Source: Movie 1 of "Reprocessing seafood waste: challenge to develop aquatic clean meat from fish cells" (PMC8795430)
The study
The authors take cells from fin tissue of the thread-sail filefish Stephanolepis cirrhifer, establish a line they call deSc, and film how the cells respond to different culture media, sera and flask coatings, with cultured fish meat as the long-term aim.

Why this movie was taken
It shows the line in its basic culture, the reference for the movies with changed conditions. The paper gives the basic condition as L-15 medium with 10% fetal bovine serum in a collagen I coated flask, at 25 °C without CO2; the cells are not genetically manipulated. It is a single grey transmitted-light view from time-lapse imaging, with no fluorescent marker. The text at lower right is a copyright notice. The methods give one picture every 60 s for the differentiation movies; whether this applies here is not stated. No clock or scale bar is visible in the first and last frames, and the total duration is not stated.

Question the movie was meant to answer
How do the cells' number, shape and arrangement in the field behave over time in basic culture?

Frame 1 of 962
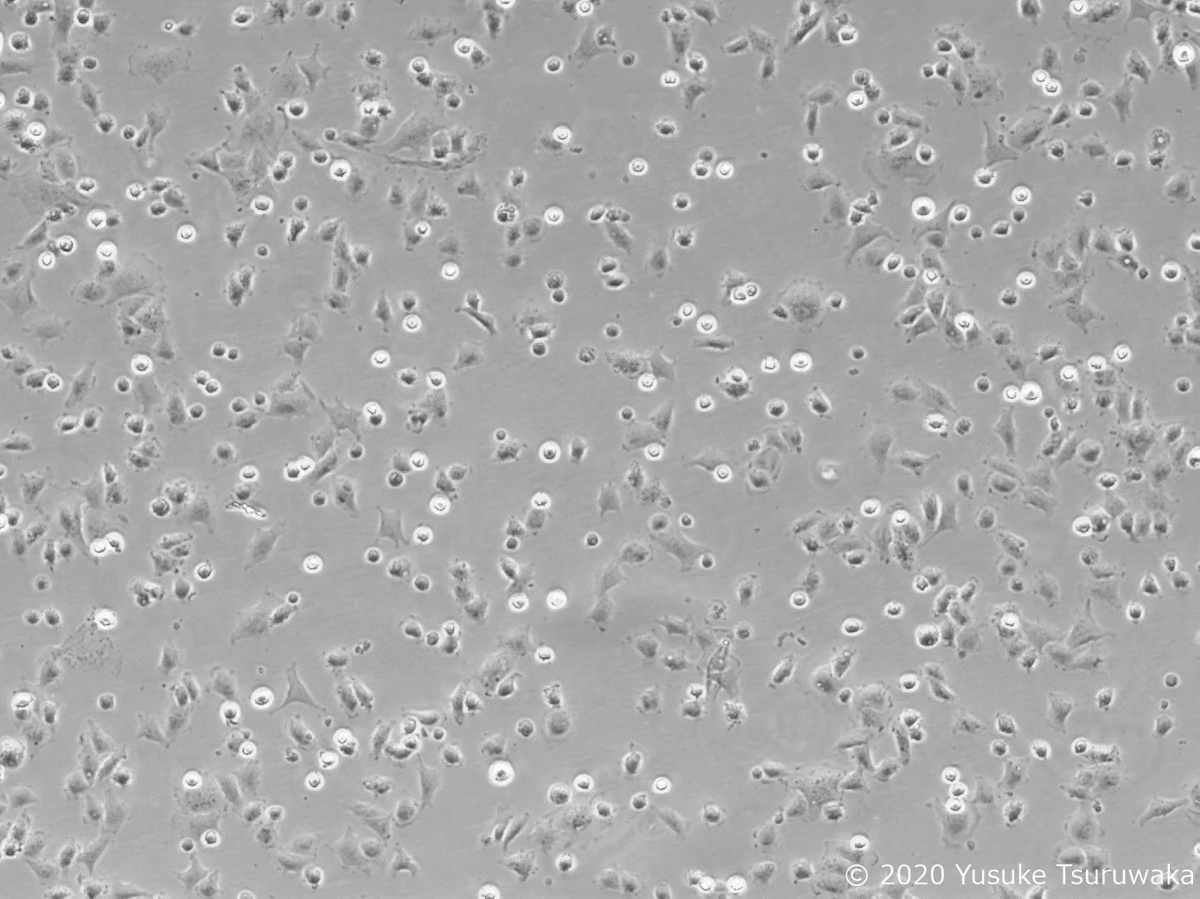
The filefish fin line deSc is a population of adherent cells, and here it appears to be partway through settling onto its collagen I-coated floor. In adherent cells generally, integrins grip the collagen, actin polymerisation pushes out lamellipodia, and actomyosin contraction sets the final shape and drives crawling. Serum supplies attachment proteins and growth factors, while L-15 buffers without CO2, and 25 °C suits a fish cell.

Several stages of adhesion coexist. Many cells are still spheres, tall enough to refract a bright phase halo; others are small, dark and only slightly flattened; others have spread into thin polygons, spindles or broad sheets with ruffled or spiky edges. This mix suggests a recent passage, with cells attaching at different rates, although some spheres could be dividing, dying or unable to attach, which one frame cannot separate. The variety of spread shapes may also reflect a mixed fin-derived population.

The cells are subconfluent: they lie singly or in small loose clusters, with plenty of bare collagen between them and no shared orientation. That leaves room to migrate and divide. The movie will test whether the round cells spread, whether numbers rise, and whether the cells stay scattered or build an ordered layer.

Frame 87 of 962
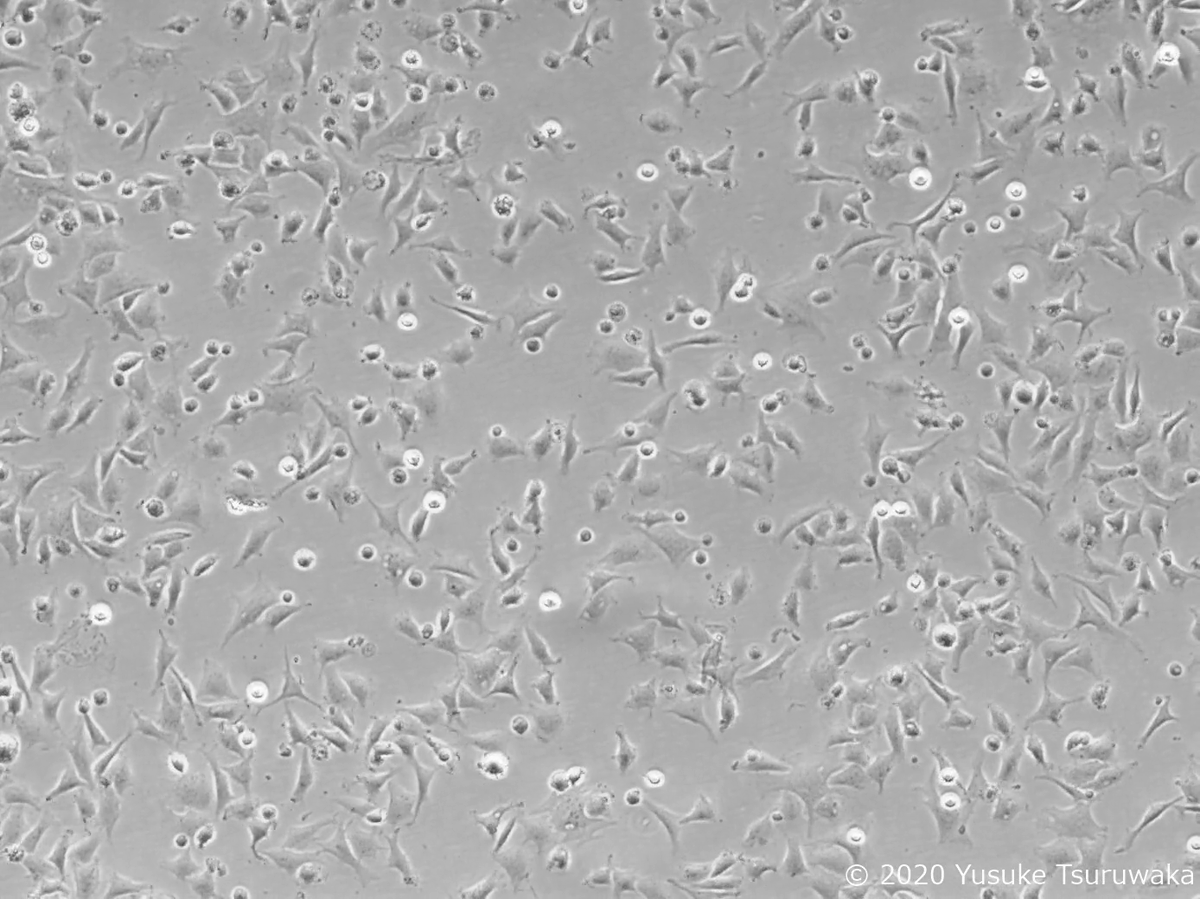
The deSc cells are converting attachment into spreading, which supports the earlier reading of a recently plated culture. The bright spheres fall by more than half, and single spheres can be followed as they lose their halo, darken and flatten, while polarised spindles, triangles and star-shaped cells with pointed processes become common. The small dark round cells also become fewer, so many were slow attachers, although a sizeable residue stays round. Underneath, integrin-collagen adhesions are probably maturing, letting actin protrusions advance while actomyosin tension pulls the unattached edges into concave arcs between anchored tips.

More collagen is covered, but mainly because each cell occupies more area; I see no clear case of division, so this is not evidence of growth. Neighbours on the denser side now touch and, in places, lie roughly parallel, though the field as a whole has no common axis.

Some spheres stay round and bright throughout, perhaps poorly adherent or non-viable, and a few cells have become granular and lumpy, possibly dying. The cells are not behaving uniformly.

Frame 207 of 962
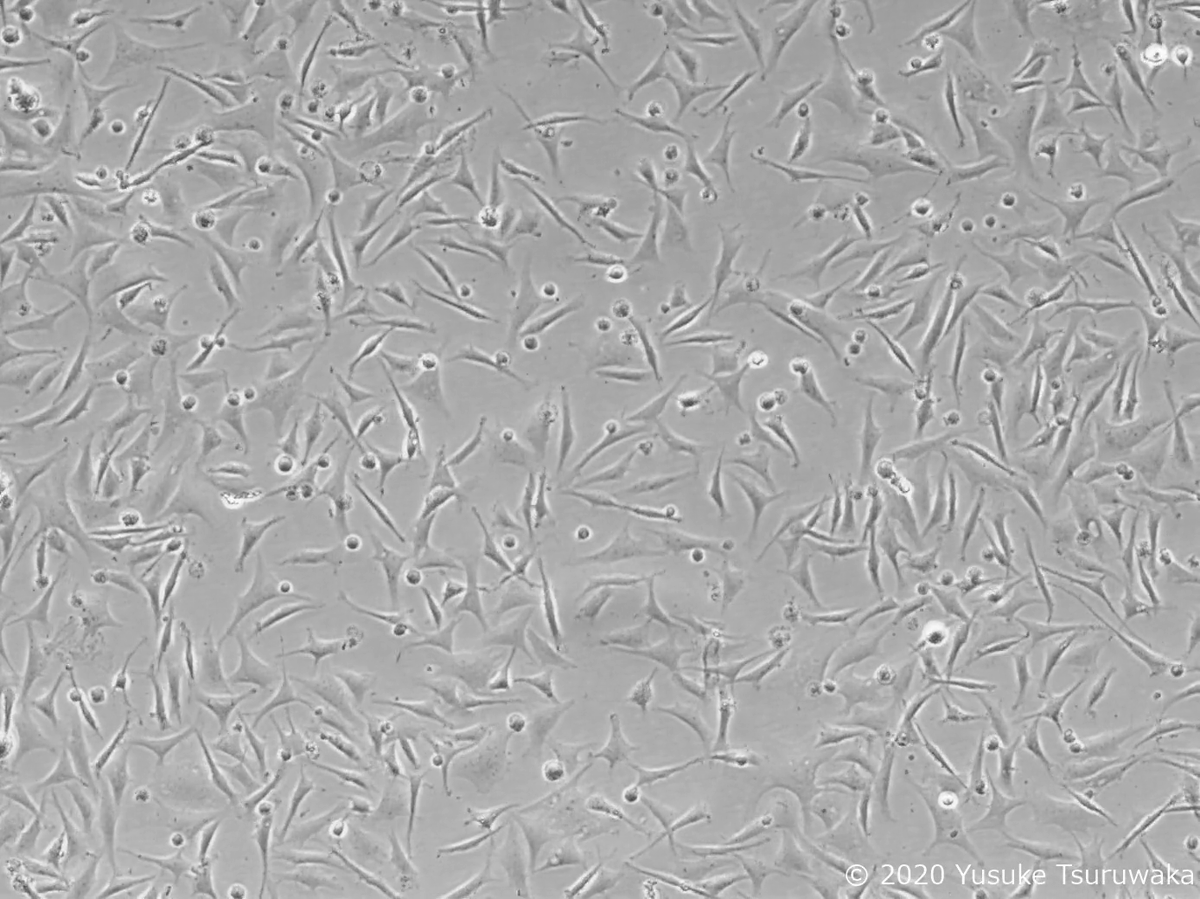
The deSc cells have moved from spreading to polarising: the short polygons and stars of the previous stage mostly become long spindles or slender triangles with drawn-out tips, giving a fibroblast-like population. In fibroblasts generally, protrusion becomes confined to the ends while actomyosin and microtubules hold the flanks narrow; the same machinery is probably at work here. The change is strongest early in the interval, then slows as cells shift and refine their shape.

Where cells are crowded, neighbours lie side by side in small parallel groups, probably through contact guidance and mutual steric hindrance. These groups point different ways, so order is local only. A few broad, thin cells persist, so shape remains mixed.

Bright spheres are now few, because most have spread, but many small dark round bodies stay round almost in place and are probably weakly adherent or non-viable. Loss among spread cells also starts: here and there a flattened cell abruptly rounds, turns bright and lumpy, then fades to a granular remnant, which fits apoptosis. I see no unambiguous division, so the greater coverage still mainly reflects spreading and elongation.

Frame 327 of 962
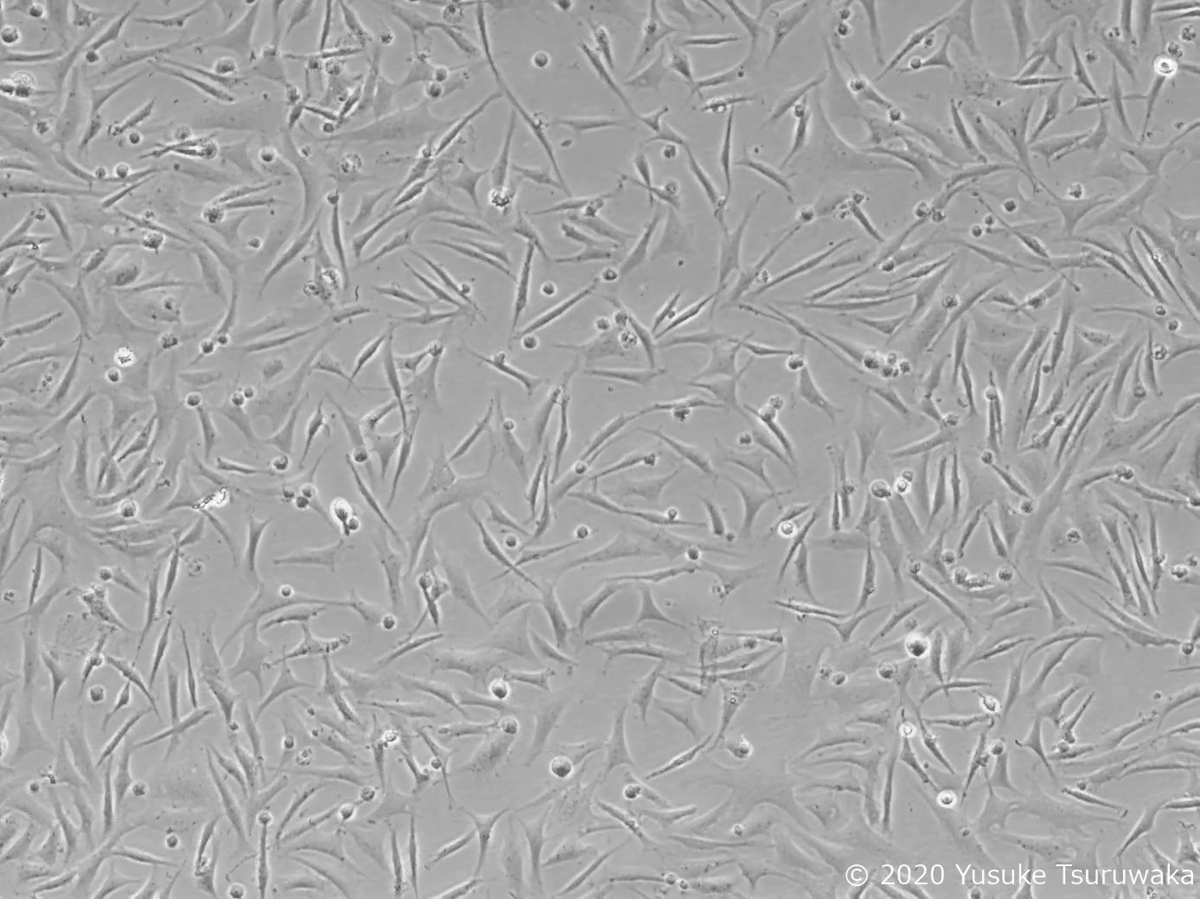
The deSc cells keep their spindle form and now mainly reposition and stretch, so the population is moving from shaping to migrating and packing. Long, thin cells extend across remaining bare patches, and on the denser side neighbours form longer parallel rows and curved fans. Contact guidance probably still drives this, since the groups keep different axes and the field remains subconfluent.

What is new is division. Near the middle of the field, one spindle shortens into a bright body, pinches into two and flattens as a pair; in the lower left, a bright sphere splits into two bodies that respread end to end. At least four such divisions fall between about frames 280 and 305, each complete within a few tens of frames. In dividing cells generally, adhesions loosen and the actomyosin cortex stiffens before a contractile ring cuts the cell in two.

Death continues beside it. Several spread cells become bright and bubble at the surface, and at least two then stay as compact, bright spheres, which fits apoptosis, so some spheres now arise from attached cells. Four divisions among several hundred cells do not establish net growth.

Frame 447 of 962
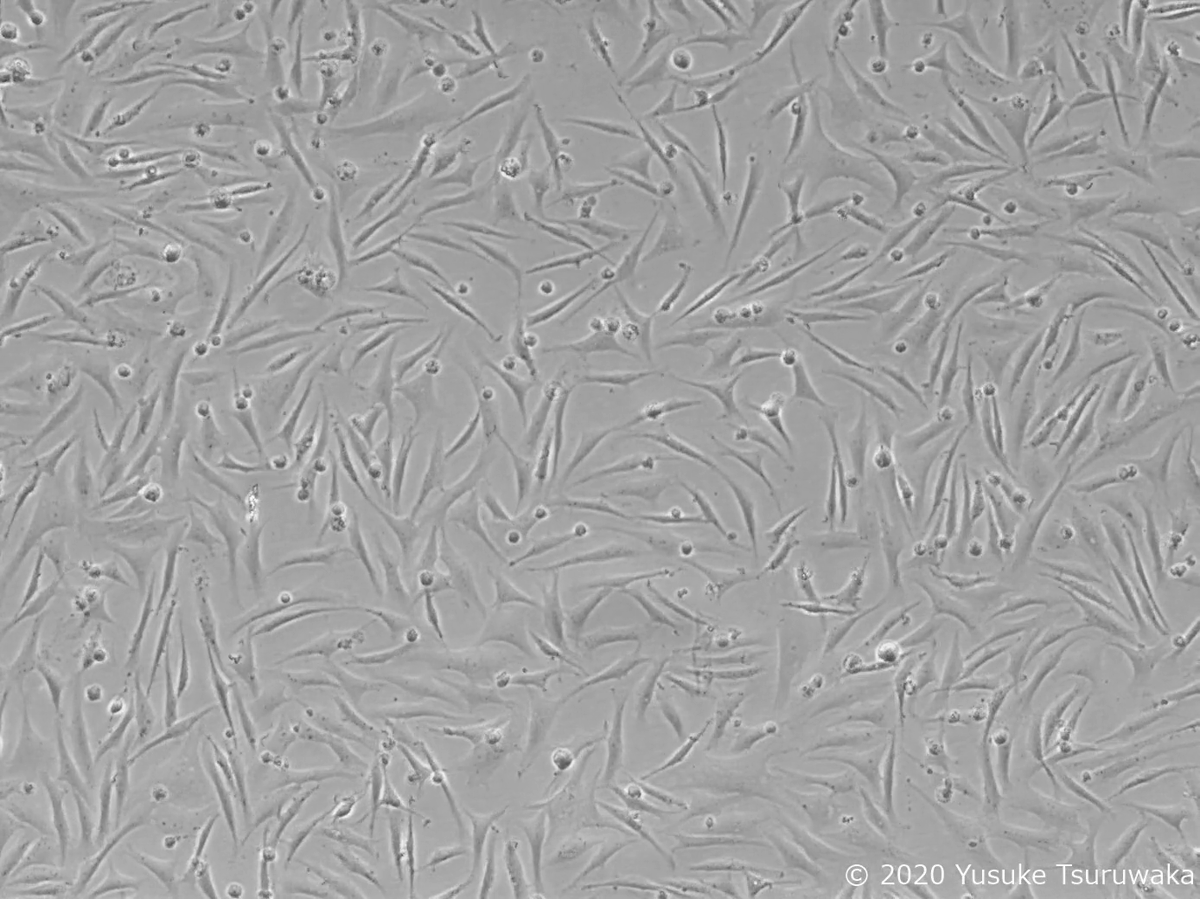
The deSc cells remain spindles and keep sliding and turning, so migration dominates over any further change of form. Local order tightens modestly: neighbours form closer parallel bundles and curved arcs, and some bare gaps narrow as cells move or stretch into them. Mutual alignment probably arises as each cell's protrusions are deflected along its neighbours' flanks, but the bundles still point different ways and bare collagen remains.

Rounding is now less common, and its outcomes differ. Two attached cells round up, pinch into pairs and respread end to end, so division continues at a low rate. Some long-lived bright spheres instead lose their halo abruptly and leave small, dark or granular bodies, which fits death of cells that never attached. Another sphere elongates into a small, lumpy, spindle-like cell; the second body beside it was already there while the sphere was intact, so this looks like late spreading rather than division.

Two neighbouring spindles late in the interval shorten and become lumpy, probably by actomyosin contraction as they retract or begin to die. Turnover therefore continues without clear net growth.

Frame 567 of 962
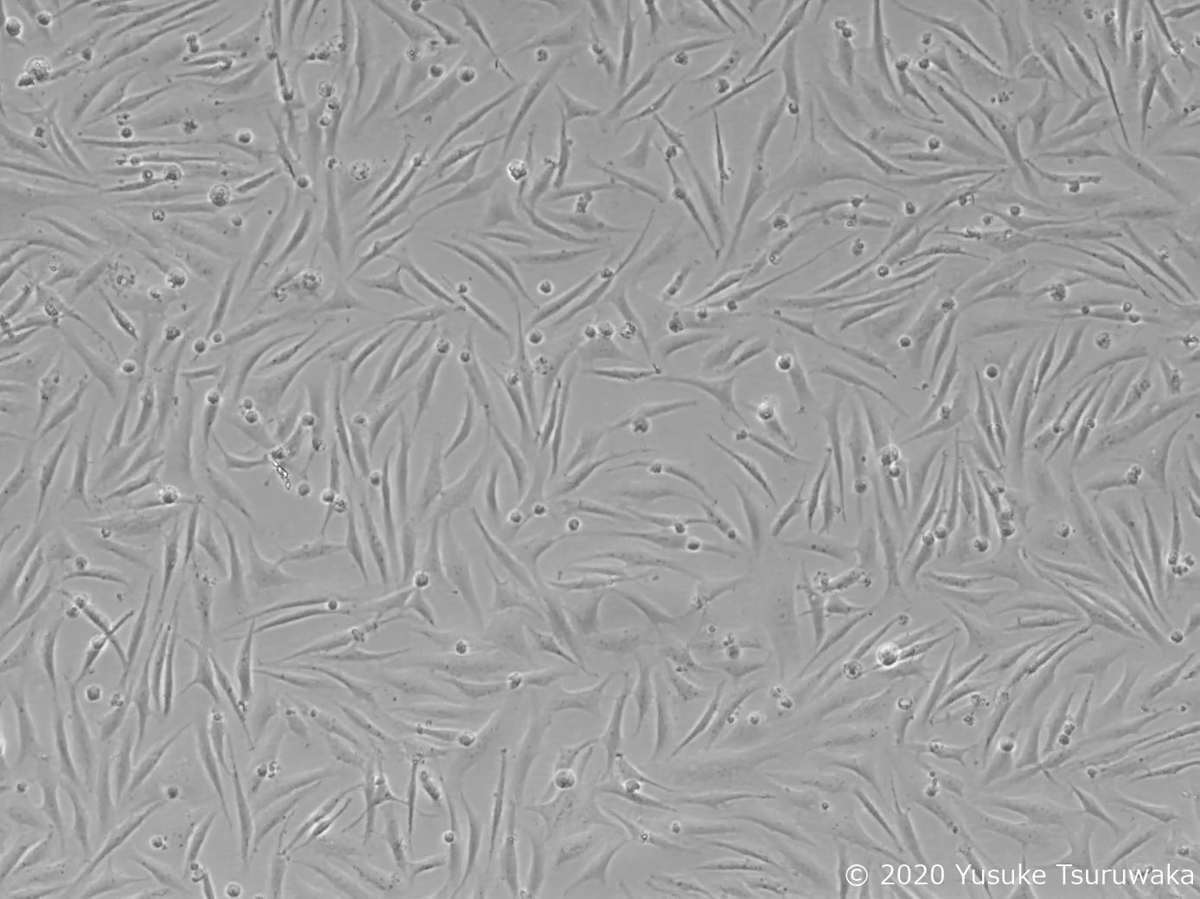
The deSc population has settled into slow rearrangement: the spindles keep sliding, turning and packing flank to flank, with no new shape class. Parallel bundles and arcs become slightly more coherent, but adjoining groups keep different axes and some bare collagen pockets persist. This fits alignment through local contacts rather than a field-wide cue.

Contact does not always keep cells apart. Of the lumpy pair noted earlier, one cell re-extends into a thin spindle and comes to lie across its neighbour as a lasting X, so its contraction was temporary and contact inhibition is probably incomplete. The other stays short and lumpy between small round bodies, so injury remains possible there. Many small round bodies stay against spindles while those cells move, suggesting that they stick to them; these could be unspread cells or remnants of dying ones.

Division is at its lowest since it began: late in the interval one cell in a crowded fan brightens and splits in two, the only pair I can follow. About the same time a flattened cell rounds, blebs and becomes a granular sphere, probably by death. Gain and loss both look small here.

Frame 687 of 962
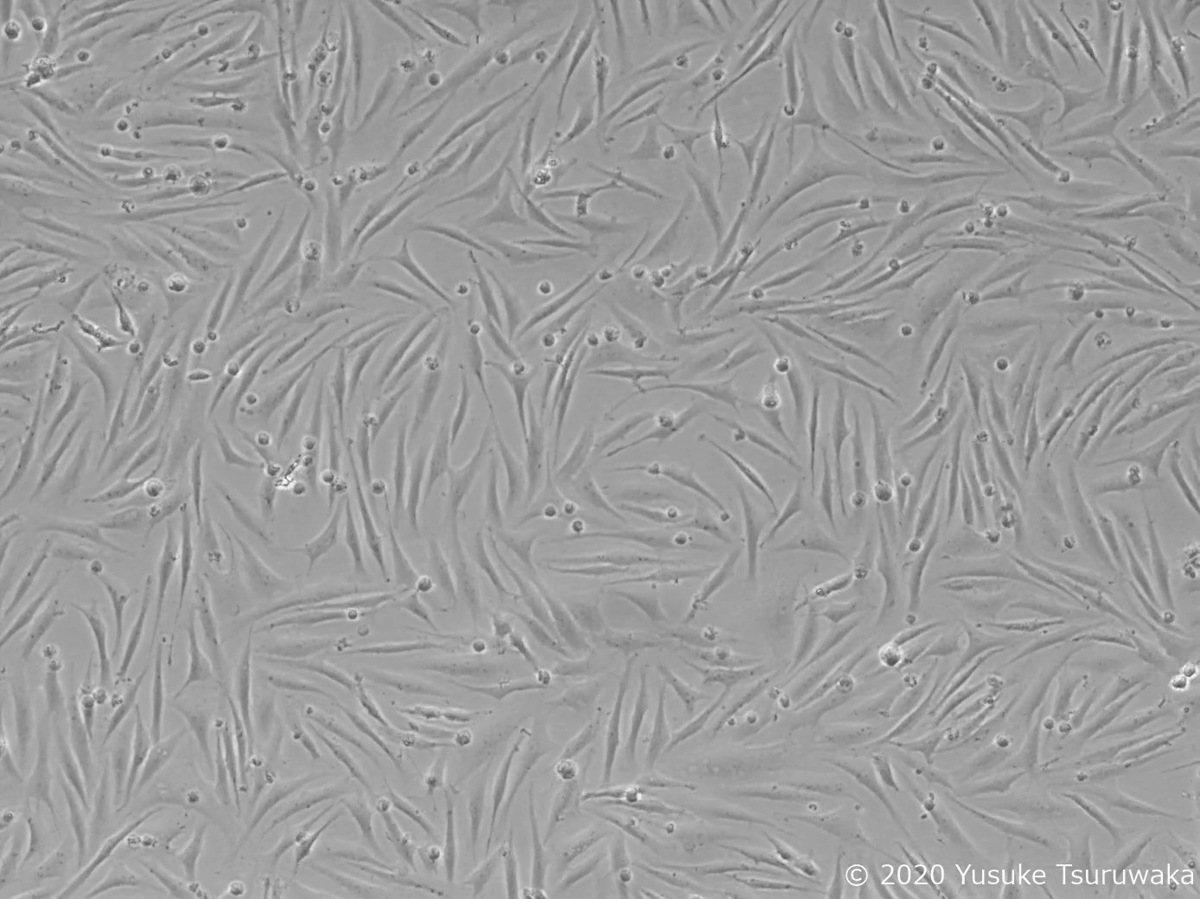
The deSc cells start dividing more often while the sheet keeps rearranging. Between about frames 600 and 687 at least eight spindles shorten into bright bodies, pinch into two and flatten again, against one clear pair in the whole previous interval. The bright doublet late in the interval is one of these, and in the crowded patch one of the bright, jagged cells is too: it rounds, splits into two and respreads. This fits cells re-entering the cycle after a lag, as passaged cultures generally do, although the trigger is not visible.

Spindles still slide past one another into neighbouring gaps, and the streams and arcs persist with different axes. Some cells become triangular or forked where groups meet, probably because conflicting contacts let several actin-rich fronts compete. The crossed pair separates, so that overlap was temporary, and the lumpy cell beside it lengthens again.

Loss is limited. Beside the dividing cell in the crowded patch, one spindle shortens and stays compact, and a long-lived granular sphere sheds or gathers fragments, favouring degeneration. Some small round bodies stay put as spindles pass, so not all ride on moving cells.

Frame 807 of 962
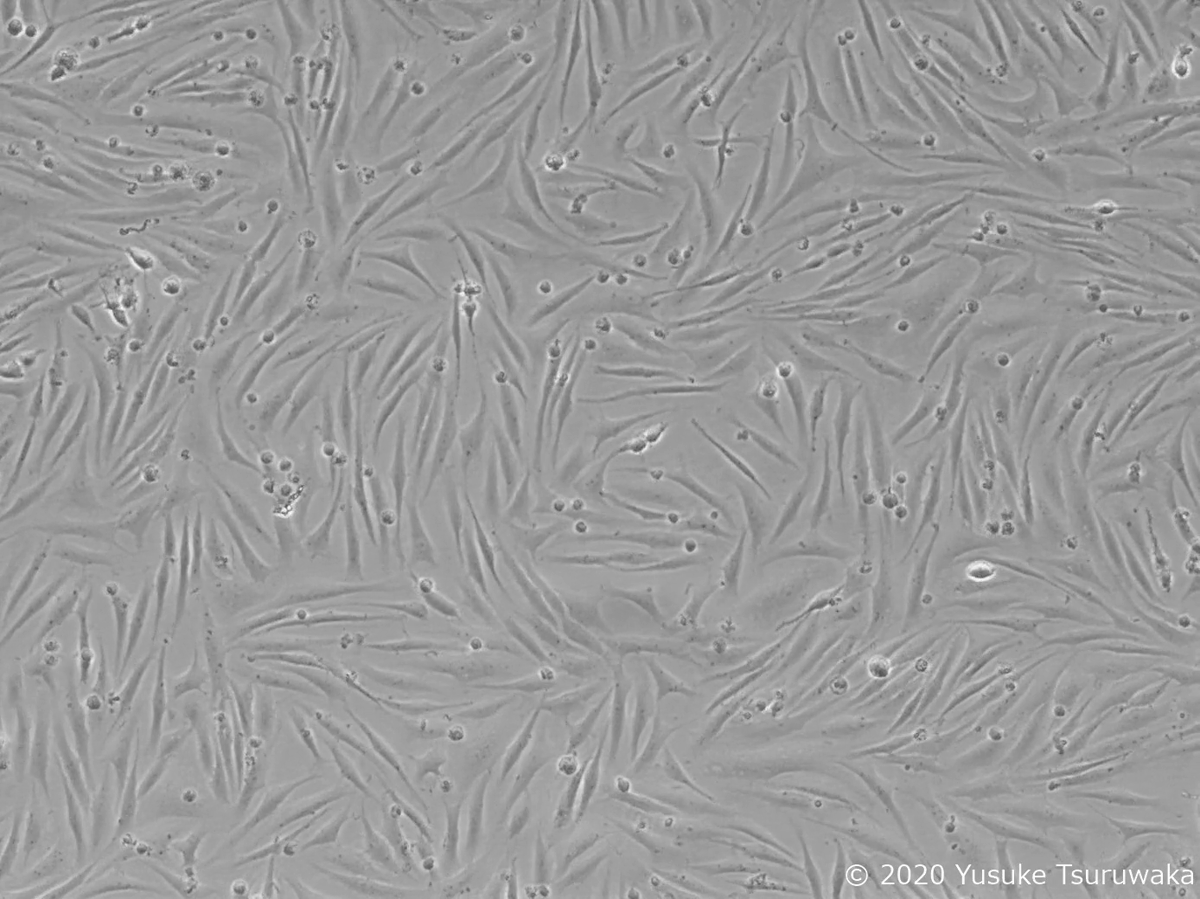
The deSc cells enter a wave of division within their existing streams and arcs. More than twenty attached spindles, scattered through the field, thicken into smooth, bright bodies, pinch into two in line and flatten back into the layer, compared with about eight in the previous interval. The bright phase of each lasts only some 12-22 frames, so a dividing cell is conspicuous briefly and then hard to pick out. Many keep thin tails along the old cell axis while rounded; these are probably retraction fibres that guide respreading. New bright ovals at the end of the interval are further cells rounding up. One late bright cell only looks multiple, because small round bodies were already sitting on it.

Not every brightening is mitosis. One spindle brightens and shortens while a broad neighbour extends across it, forming a lasting cross of two overlapping cells. In the crowded patch, the shortened spindle stays compact, and bright, lumpy material swells beside it late in the interval, so damage there is possible.

Visible deaths are now few beside the divisions, so cell number is probably rising, although cells crossing the field edges are not accounted for.

